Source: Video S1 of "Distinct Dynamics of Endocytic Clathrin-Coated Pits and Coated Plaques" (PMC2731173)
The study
The authors film clathrin, the protein that forms coats on membrane during endocytosis, in living cultured mammalian cells. They compare clathrin assemblies on the free (top) surface of cells with those on the adherent (bottom) surface that touches the coverslip, and test which other proteins are involved.

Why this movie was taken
It is part of the basic description of clathrin assemblies, and covers the top surface. The cell is an untreated Swiss 3T3 mouse fibroblast stably expressing clathrin light chain a fused to DsRed (LCa-DsRed), shown in grey; bright spots are places where labelled clathrin is concentrated. The label marks clathrin on any membrane, including internal ones such as endosomes. Single panel, spinning disk confocal, focused on the top of the cell, 100-ms exposures, one frame every 5 s. The file has 46 frames and the printed clock runs from 00:00:00 to 00:03:45 (225 s); the caption states 68 frames (340 s), so the file seems shorter than described. No scale bar is given.

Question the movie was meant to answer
How do clathrin spots on the free surface of the cell behave over time, in brightness, duration and position?

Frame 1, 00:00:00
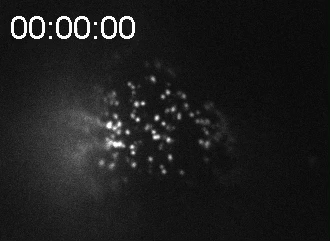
The free surface of this fibroblast carries several dozen separate clathrin assemblies, seen as compact LCa-DsRed spots of unequal brightness. In other work, AP2 adaptors gather cargo and recruit clathrin triskelia, which assemble into a lattice as the membrane bends into a pit. Dynamin then helps cut the neck, and Hsc70 with auxilin strips the coat within seconds. A pit should therefore brighten as clathrin is added and disappear as the vesicle uncoats or leaves focus, typically over tens of seconds to a couple of minutes. The movie asks whether top-surface assemblies follow that cycle and stay in place, or persist as the large, flat plaques described on adherent membrane can.

Most spots here look small and round, as expected for individual pits, and their range of brightness may reflect different stages of assembly, though one frame cannot show this. The dark region beneath them is probably the nucleus, with its dome of membrane in focus; fainter spots at the margin fit membrane curving away from the focal plane. The brightest, crowded structures border a diffuse haze, probably out-of-focus juxtanuclear cytoplasm, so some may be endosomal or trans-Golgi clathrin rather than surface pits.

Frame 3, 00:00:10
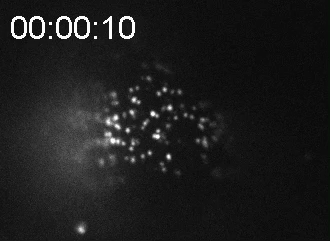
Most clathrin assemblies persist over these 10 s, while the surface carrying them probably shifts. Many LCa-DsRed spots move together but not uniformly: those at the far margin shift mostly toward the juxtanuclear side, central ones less so, and those beside the haze move mainly along its edge. This uneven motion suggests cortical flow or a change in cell shape rather than stage drift alone. Some neighbours also move relative to each other: one central pair draws steadily closer, so these assemblies have some lateral freedom.

Individual coats change too. One bright spot near the centre dims at 5 s and is barely visible at 10 s, which fits uncoating or a vesicle leaving focus; the movie cannot separate these. The elongated bright bar beside the haze resolves into separate spots, so it was probably several crowded assemblies rather than one plaque.

The large, isolated body that enters well away from the array moves quickly and is probably not a surface pit.

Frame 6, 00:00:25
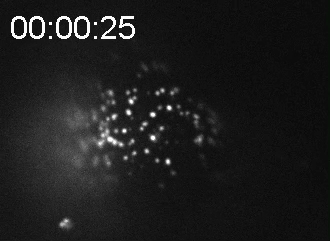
Most clathrin assemblies survive these 15 s, but they are still mobile. Spots at the far margin, across the centre and beside the haze all shift toward the juxtanuclear side, while several of the brightest central coats stay almost in place. The shared part of this motion could be a movement of the whole cell or stage; the lagging coats and the faster far margin suggest that membrane and cortex also deform locally. A pair near the upper edge changes its relative orientation without either spot being lost, probably coats moving semi-independently.

LCa-DsRed also changes at individual sites. A small satellite beside the brightest central coat lasts until 20 s and is not resolved at 25 s; it may have uncoated, left focus, or merged with its neighbour optically. A faint upper-margin spot fades away, while a new spot appears beside a bright one near the haze by 25 s, either newly assembled or moved in.

The large isolated body resolves into several spots and moves erratically, so it is probably a mobile cluster rather than a single structure.

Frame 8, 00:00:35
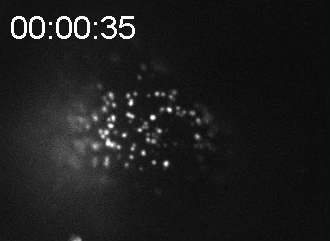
One of the brightest central clathrin assemblies breaks up into several smaller ones. The LCa-DsRed spot becomes dimmer and irregular at 30 s, then gives way to a cluster of about four or five fainter spots at 35 s. The summed signal of the area stays roughly the same, although the original peak was too bright for the display to record fully, so existing clathrin probably spread out rather than being shed: either crowded pits moved apart, or an endosome bearing several coats changed shape or divided. I would revise the earlier reading of it as a single coat; the satellite lost at 25 s may simply have overlapped it.

Two isolated coats, one above and one below the array, behave differently. Each is faint at 25 s and brightens at every frame to 35 s while staying small and sharp, as expected when clathrin adds to a single growing pit; spots that leave focus in this movie broaden instead.

The isolated bright coat above the cluster stays compact, and most neighbours can still be followed. A few faint marginal spots disappear, where membrane curvature makes focus loss as plausible as uncoating.

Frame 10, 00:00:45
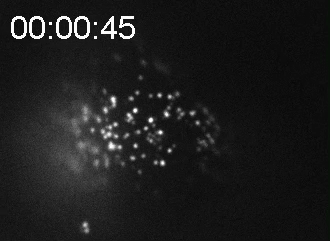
Individual clathrin assemblies now gain and lose clathrin independently while most of the array persists. In the upper row, one LCa-DsRed spot fades stepwise at 40 s and is gone by 45 s. Its close neighbour stays bright, so uncoating or departure of a vesicle fits better than a general focus shift. In the cluster formed by the earlier break-up, one member brightens as several others dim. This probably reflects coats in different states, though tilting of a shared endosome could look similar. A spot below this cluster brightens at 45 s, too abruptly to separate rapid assembly from arrival.

Coats also keep moving laterally. The bright lower coat and its neighbour draw together without merging, and one upper pair appears to reorient. The nearby doublet now resolves into a small group, while the isolated central coat remains compact. Haze at the far margin resolves into separate spots, so that membrane probably moved into focus. The mobile body returns as a doublet that rotates within 5 s, which fits a tumbling, unanchored structure.

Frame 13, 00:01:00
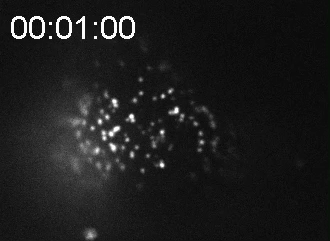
Clathrin assemblies are dispersing, gathering and growing, while most of the array is retained. The central coat that had stayed compact dims at 50 s, lies among fainter LCa-DsRed spots by 55 s, and has only weak spots at its site by 60 s. Neighbouring coats stay bright and the site loses more than half its signal, so shedding of clathrin, or departure of the vesicle, explains most of this. It differs from the earlier break-up, where the signal was largely kept in the fragments.

The two isolated coats above and below the array keep brightening, by about a third to a half over this interval, and stay equally sharp. So slow growth of single pits goes on beside the abrupt regrouping.

Coats elsewhere converge. A bright spot and a small group near the centre close into a tight cluster, and two coats toward the far margin draw together until they touch. Signal in such clusters can rise by overlap without new assembly, and fusion cannot be shown.

The dispersed cluster forms a faint ring or arch at 50–55 s, which modestly favours coats around a rounded endosome, though chance grouping remains possible. The bright spot below it fades within 5 s, probably too briefly for a full coat cycle.

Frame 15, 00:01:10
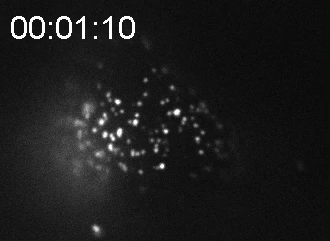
Composite clathrin assemblies keep coming apart, and this interval catches one partial break-up. Near the haze, an elongated bright structure separates by 1:05 into a persistent, compact coat and about three faint LCa-DsRed spots, which spread farther from it by 1:10. Spots this close together and separating within 5 s were probably pre-existing coats, either crowded on the surface or carried by an endosome that tubulated or divided. The coat that stays bright argues against loss of focus.

Rearrangement runs both ways. A tight central cluster loosens as a smaller spot pulls away, while a close pair near the haze becomes one round spot and another group condenses into a brighter coat with a satellite. Optical overlap could explain both without fusion or new assembly.

The upper coats drift away from the haze while the bright lower coat barely moves, again fitting local deformation. Dimming of the far-margin arc as a whole probably reflects curved membrane leaving focus rather than coordinated uncoating.

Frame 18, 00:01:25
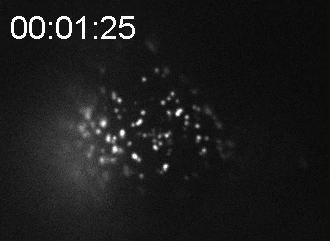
Clathrin assemblies again regroup faster than coats are normally built. Near the centre, a row of three LCa-DsRed spots becomes one bright coat with a small satellite by 1:15, then stays that way to 1:25. This fits existing coats drawing together until they overlap optically, since the summed signal of the group hardly changes as the peak jumps; later the peak reaches the top of the display range, so its steadiness says little. A large bright assembly beside the haze resolves into two spots at 1:15 and is single again at 1:20, so such reorganisation can be reversible.

Some coats also lose signal locally. One upper spot vanishes within 5 s while its neighbours persist, consistent with uncoating or departure. The isolated coats above and below the array have meanwhile almost stopped brightening, as completed coats would before budding, and the lower one begins to dim by 1:25.

In the central cluster, one bright member dims as a lower one brightens, and by 1:25 several faint spots form a rough line through it. They might lie along a tubular endosome, but chance alignment of surface pits is equally possible. The bright lower coat persists while its satellite swings around it, suggesting loosely coupled neighbours.

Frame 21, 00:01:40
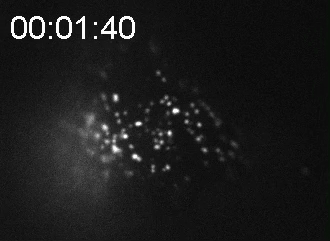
Two isolated clathrin assemblies finish what look like complete pit cycles. The coats above and below the array, which had brightened for about 50 s or more from 0:25 and then levelled off, lose their LCa-DsRed within 10–15 s and are gone by 1:40. They stay small and sharp as they fade, do not fragment, and a spot near the upper one holds its brightness. Uncoating of a budded vesicle therefore fits better than loss of focus. Both lasted about 70–75 s, close to the 60 ± 11 s reported for pits on the free surface of BSC1 cells [PMC2868873].

Regrouping continues elsewhere. The bright spot at the lower edge of the array, followed by a small satellite, holds until 1:30. By 1:35 it is dimmer, with a separate pair beside it and nearly unchanged total signal, so existing clathrin probably redistributed. In the centre, a coat next to an elongated assembly draws close at 1:30, moves away at 1:35, then loses more than half its signal by 1:40, leaving faint spots; here shedding or departure is likely.

Near the haze, a faint streak and a brighter coat line up, then condense into one bright oval by 1:40, probably by overlap. The far-margin spots sharpen together, so that membrane probably returned to focus.

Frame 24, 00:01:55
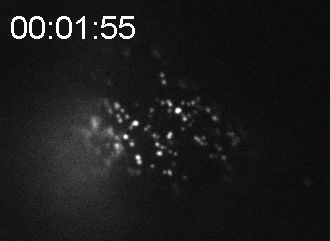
Pair-like clathrin assemblies keep coming apart gradually or abruptly, while single coats also disappear. Beside the upper part of the haze, a bright LCa-DsRed spot becomes two-lobed at 1:45, dims, and has a separate small neighbour by 1:55 while moving inward. This slower separation fits crowded coats moving apart better than one coat disassembling, though clathrin could also be lost. Toward the far margin, a compact spot at 1:50 gives way to three dimmer ones within 5 s, too fast for new pits, with nearly all the local signal kept.

Nearby, a single far-margin coat that could be followed for about 75 s loses most of its signal within 5 s at 1:45 and is then gone. Much of the far-margin membrane is sharpening at that moment, so uncoating or departure of a vesicle fits better than focus loss.

The brightest upper coat survives without fragmenting. The isolated upper pair and the lower bright doublet both turn without either member being lost; whether a shared carrier links them or they are independent surface coats remains unresolved.

Assemblies beside the haze blur together while part of the far-margin arc sharpens into spots, suggesting that the cell's upper surface probably tilts or reshapes through the focal plane.

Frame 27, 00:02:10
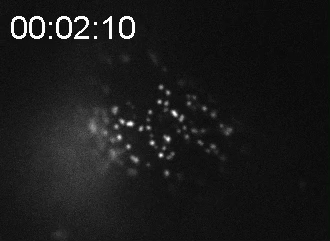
Clathrin assemblies again regroup while most of the array is conserved, and the coat that had looked most stable now shows structure. The brightest upper coat stays compact to 2:05, then becomes dimmer and elongated at 2:10, so it may be another composite, although a neighbour sliding into overlap would look similar. Beside the haze, a bright coat and its faint satellite close into one two-lobed body. Nearby, a tight faint pair separates steadily, with both LCa-DsRed spots retained. That favours existing coats moving apart over disassembly.

The isolated upper pair no longer has a certain history. At 2:00 one spot remains near its site and another lies closer to the array. Either the pair moved and stretched, or one member was lost and a coat from the row below moved up. The resulting two spots then persist and draw closer.

From 2:00 to 2:10 coats across the array shift toward the juxtanuclear side, those at the far margin fastest and the central ones least. The shared direction could be movement of the whole cell or stage, but the unequal speeds suggest that the surface still deforms.

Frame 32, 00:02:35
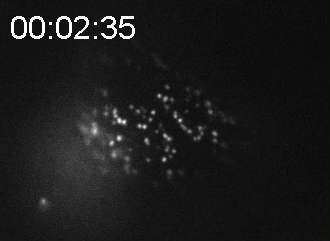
Clathrin assemblies now draw into short chains without losing their separate identities. Beside the haze, a bright LCa-DsRed pair closes up and by 2:35 forms one bent row with the spots above it. A neighbouring pair nearly touches at 2:30 and is still two spots at 2:35. From the formerly brightest upper coat toward the far margin, about five spots also line up in a curve. They may share a tubular endosome, or sit on a ridge or cortical filament at the surface; the label cannot distinguish these.

That upper coat dims mostly by 2:20 but remains, so it has redistributed or lost some clathrin rather than completed a cycle. In contrast, a few faint spots in the gap between the haze and the upper group strengthen gradually over about 15 s. These are better candidates for new assembly than the abrupt appearances, though they could be rising into focus: the far-margin arc dims as structures beside the haze brighten, which fits continued tilting of the surface.

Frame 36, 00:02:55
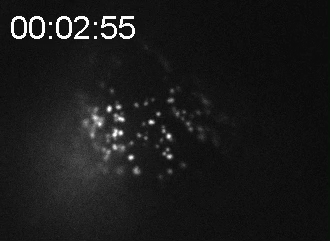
Clathrin assemblies condense in the centre while the chains beside them loosen. One close central pair becomes a single bright LCa-DsRed spot by 2:40 and stays bright to 2:55. A second closes more slowly, reaching one oval by 2:55. Both look like existing coats overlapping; fusion cannot be shown. Another bright central doublet instead dims within 5 s and separates into two faint spots, again without a clear coat cycle.

The curved far-margin chain holds to 2:40, then dims and spreads, and the bent row beside the haze breaks into smaller groups. Chains this brief favour transient alignment or a deforming carrier over a fixed scaffold.

Near the haze, one coat brightens steadily over 20 s. Assembly is possible, but its neighbours sharpen too as the far-margin arc fades, so continued tilting of the surface is the likelier cause. The faint spots suggested earlier as new pits persist without clear further growth, leaving that suggestion weak.

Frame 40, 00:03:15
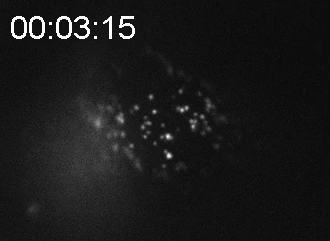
The cell's upper surface probably tilts back through the focal plane, reversing the earlier trend. Clathrin assemblies beside the haze dim and blur together, mostly after 3:05, while the far-margin arc sharpens into discrete LCa-DsRed spots. Such opposite, regional changes do not fit coordinated uncoating on one side and assembly on the other. They also weaken assembly as the reason for the recent brightening near the haze.

Local regrouping continues. The central oval formed by 2:55 dims within 5 s, and by 3:15 only a loose group of faint spots occupies its area, so dispersal and some clathrin loss both remain possible. The bright coat below it loosens at 3:00 but brightens again with a satellite. The lower central coat stays bright throughout, showing that some assemblies outlast their neighbours' rearrangements. Two coats at the haze's lower edge draw together, then become a dim streak, probably as they leave focus.

The mobile body, or a similar one, returns compact at 3:00, resolves into several spots at 3:05, then blurs, again fitting an unanchored cluster passing through focus.

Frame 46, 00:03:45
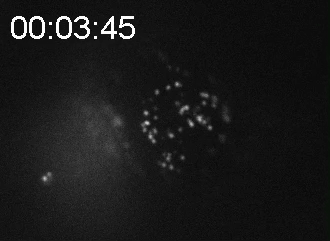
The last coat that had seemed stable also comes apart. The bright lower assembly stays compact to 3:35, dims by 3:40 and is replaced by a loose group of about five fainter LCa-DsRed spots by 3:45. Two of these probably lay beside it already at 3:35, and the area loses at least a third of its signal, so shedding and dispersal both contribute. The bright central assembly loosens at 3:25, and its pieces appear to move toward the haze with little loss of signal, joining spots there in a curved chain. Existing clathrin again seems to spread and regroup, on crowded membrane or an endosome.

Two upper spots close into a pair by 3:30, turn by 3:35, then separate. Haze-side coats keep blurring, and the remaining spots now partly ring a darker centre, perhaps where the focal plane cuts a domed surface.

Across the movie, resolved spots fall from about 85 to 40, but almost all haze-side spots go while the far margin keeps most of its own, so focus explains more of this than net loss of coats. Most assemblies are mobile and regroup, yet isolated ones show the expected pit cycle: slow brightening, a plateau, and abrupt loss after a little over a minute.

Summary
Clathrin normally assembles with AP2 into pits that bend the membrane, pinch off and uncoat, typically within 30–90 s in BSC1 cells [PMC2868873]. Here several dozen LCa-DsRed assemblies occupy the focused upper region of the fibroblast, probably on the membrane over the nucleus, although endosomal clathrin is not excluded. Most persist from one frame to the next while shifting laterally and unevenly, which suggests that the surface deforms.

Two well-isolated coats complete a recognisable cycle: faint at 0:25, brightening for about 50 s or more, levelling off, and lost within 10–15 s before 1:40. Other single spots vanish abruptly while neighbours persist (0:35–0:45, 1:40–1:50).

In the crowded areas, bright spots give way to clusters of fainter ones (0:30–0:35, 1:30–1:35), and others draw together (1:10–1:15, 2:35–2:40), with little change in summed signal, so existing clathrin probably regroups. Other dispersals lose much of their signal (0:50–1:00, 3:35–3:45), as shedding or departure would predict.

Haze-side and far-margin spots sharpen and blur in opposition after 2:10, probably as the surface tilts. By 3:45 fewer spots remain, mainly because the haze side has left focus.

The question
Position: the spots are small, separate and mobile, and the pattern at any moment is essentially unrecognisable 45 s later. No large assembly stays fixed. In the authors' companion movie of the adherent surface of this cell type, by contrast, some bright spots stay in place for the same 225 s. Nothing here resembles a stationary plaque, although a small one could be missed on this moving surface.

Brightness: the clearest isolated spots rise gradually, level off and fall quickly, staying equally sharp, so their signal reports clathrin gained and lost. In crowded areas overlap and focus also contribute, and the brightest spots exceed the display range, so their peaks cannot be compared.

Duration: the two clearest cycles last about 70–75 s, close to the 60 ± 11 s reported for the free surface of BSC1 cells [PMC2868873]. Some bright spots last 90 s or more but may be composites. The movie therefore fits short-lived coated pits, shown clearly for only a few coats; both clear cycles ran over nearly the same period, so a small focus contribution cannot be excluded.

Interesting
1. Clathrin assemblies split into clusters or line up in rings and chains (0:35, 0:50–0:55, 2:35). They could be crowded pits, or coats on a deforming endosome. I am fairly sure of the groupings, but unsure of the carrier and of each spot's lineage. Imaging AP2 and an endosomal marker such as Hrs alongside clathrin, in fast z-stacks, would separate these.

2. Coats in different regions often move the same way but at different speeds, the far margin fastest (0:00–0:25, 2:00–2:10), and the two sides go in and out of focus oppositely (2:10–3:15). Cortical flow or a nucleus shifting beneath the membrane could do this, on top of any whole-cell movement. I am moderately confident that the surface deforms. Membrane and nuclear labels with fixed beads would test it, then actin or myosin inhibition.

3. A bright, isolated body appears away from the array, as a rotating doublet (0:45) and later as a compact body or small cluster (2:35, 3:45). It may be a clathrin-bearing endosome or unattached material, and may not be the same object each time. I am unsure. Transferrin uptake, a cell-outline marker and continuous volumetric tracking would help.

